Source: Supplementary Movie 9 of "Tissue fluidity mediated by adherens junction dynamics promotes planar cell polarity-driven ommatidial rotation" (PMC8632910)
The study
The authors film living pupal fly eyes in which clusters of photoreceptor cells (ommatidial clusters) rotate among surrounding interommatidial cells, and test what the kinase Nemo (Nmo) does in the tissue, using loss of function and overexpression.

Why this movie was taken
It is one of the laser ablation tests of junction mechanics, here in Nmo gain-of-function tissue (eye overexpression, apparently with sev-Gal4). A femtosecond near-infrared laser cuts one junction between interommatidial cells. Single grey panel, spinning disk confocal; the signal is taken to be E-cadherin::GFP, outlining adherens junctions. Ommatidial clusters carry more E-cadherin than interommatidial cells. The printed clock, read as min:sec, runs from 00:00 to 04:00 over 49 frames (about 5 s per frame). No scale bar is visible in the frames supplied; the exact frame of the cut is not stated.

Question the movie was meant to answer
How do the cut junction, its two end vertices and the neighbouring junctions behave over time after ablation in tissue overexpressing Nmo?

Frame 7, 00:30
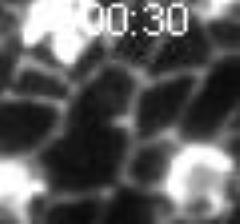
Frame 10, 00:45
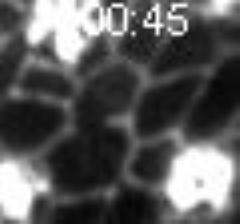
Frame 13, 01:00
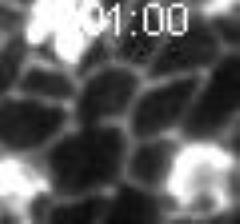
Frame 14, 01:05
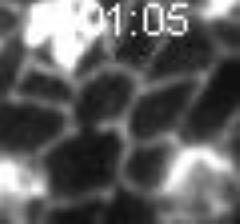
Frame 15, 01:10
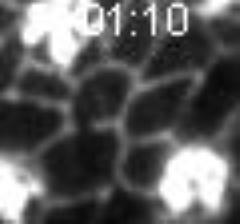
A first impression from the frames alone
Recoil reverses and overshoots while the E-cadherin gap is still open. Frames: the vertices separate on cutting (peak near frame 7), come back to the original spacing by about frame 13, and then sit slightly closer than before the cut while a gap in E-cadherin remains until about frame 32. The inward movement runs through frames in which the round cluster looks the same and does not undo itself at later focus changes. Established: passive viscoelastic recoil should slow and plateau, not reverse. Inference: something works against the recoil, such as surviving or newly recruited actomyosin across low-cadherin cortex, or pressure from neighbours. An incomplete cut (bleaching plus temporary cortical weakening) would also fit. sev-Gal4, if used, drives mainly in subsets of cluster cells, so extra Nemo in these two cells is itself unconfirmed and the effect could be indirect.

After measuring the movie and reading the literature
Cut cell border springs back and re-forms
In one fly eye overproducing the Nemo kinase, the ends of a laser-cut cell border spring apart for about 15-20 seconds, then come back and the border re-forms slightly short, which the authors already report and plot for eight cuts.

The tests that would settle the cause - myosin or membrane imaging, z-stacks, re-cutting, a second gain-of-function movie - cannot be run here. What follows rests on one cut.

On re-checking I found that my first landmarks sat below the vertices, so I re-placed them and repeated the measurement with 30 jittered start positions. The spacing was flat before the cut, rose to about +32% at frame 7, and was back to baseline at frame 13-14. It was shorter than before the cut in 30 of 30 re-runs at every sampled frame from 16: about -9% at frame 21, -11% at 31 and -19% at 37. By the end it was -9%, with a wide placement range (-5 to -24%). The recoil and reversal are confirmed.

The overshoot while the gap is open is weaker. E-cadherin was absent in frames 4-12 and clearly low to frame 22, then near its pre-cut contrast from frame 23. In frames 15-22 the border was only 3-7% short, while a field-wide vertex pair was up to 4% short and another pair 2-5% short. Most of that early overshoot may be shared with the field. The larger shortening comes when E-cadherin has largely returned. Focus jumps coincide with the peak and the crossing (frames 7-8, 13-14), though in-focus frames on both sides show the same reversal.

In the paired movie 0 of 2 cuts reverse: control reached +70% and nmo loss-of-function +53%.

Seen: recoil, return, refilling, modest shortening. Untested: the force. A single passive viscoelastic element should not reverse (established mechanics), so active contraction or pressure from neighbours is inferred. Faster E-cadherin recovery after bleaching in this genotype fits rapid repair, but equally means that a partly bleached, partly cut border could refill. Which cells express Nemo here is not shown.

The source paper already says this: contraction back to the initial distance and repair 'in most cases', a mean of eight cuts that goes below zero (Fig. 6g), and a movie description naming gap-shrinkage and rebuilding. This cut is larger and faster than that mean (+13% peak, zero near 200 s). Supplementary Fig. 8 covers only loss of function. What remains is the order of shortening and refilling, in one cut, mostly within field movement. The finding is real but already reported, and I score it low.

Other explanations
1. Partial cut (bleaching plus temporary cortical weakening): FOR - a right-hand stub persists, and E-cadherin recovers fast after bleaching alone in this genotype, so refilling does not prove repair of a full cut. AGAINST - recoil of about +32%. About 22%.
2. Ongoing shrinkage or push by neighbours unrelated to the cut: FOR - LL-FR -3 to -6%, UR-LBr down to -12%, neighbouring border vR-BR +7 to +16% from frame 8. AGAINST - only 10 s of pre-cut baseline, flat; cannot explain the fast return from +33% to 0 in 35 s. About 13% as the main cause, likely a part of the late overshoot.
3. Focus/drift artefact: FOR - focus jumps at frames 7-8 and 13-14. AGAINST - in-focus frames give the same course; field pair changes 6% at most. About 3% for the reversal; not excluded for the first few % of overshoot.
4. Indirect effect through cluster cells: eye gain-of-function was driven by sev-Gal4; which cells express it here is not shown. Cannot tell.

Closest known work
Nearest: PMC8632910 (source; opened, passages and Fig. 6). Same experiment, reversal, mean shortening below zero, and repair, n = 8. Left as new: only the relative timing of spacing and E-cadherin refilling, in one cut.
PMC6291457 (opened, passages): junction cuts in WT and Rab5DN amnioserosa; Rab5DN lowers retraction velocity. Same theme of endocytosis and junction tension; no reversal described in the passages read.
PMC6235569 (opened, passages): damped oscillations after imposed shear need actomyosin and E-cadherin. An active response to a different, tissue-scale perturbation.
PMC6424563 (abstract only, not opened): junctional and medial-apical ablation in Xenopus; bears on the medial actomyosin option.

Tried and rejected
First vertex track: landmarks about 10 px below the vertices; replaced by checks. Its -25% end state and its 'far pair within +3/-8%' control are withdrawn. Whole-frame phase correlation gave unstable shifts. Searches for E-cadherin turnover and wound-repair precedents gave no closer ablation result.

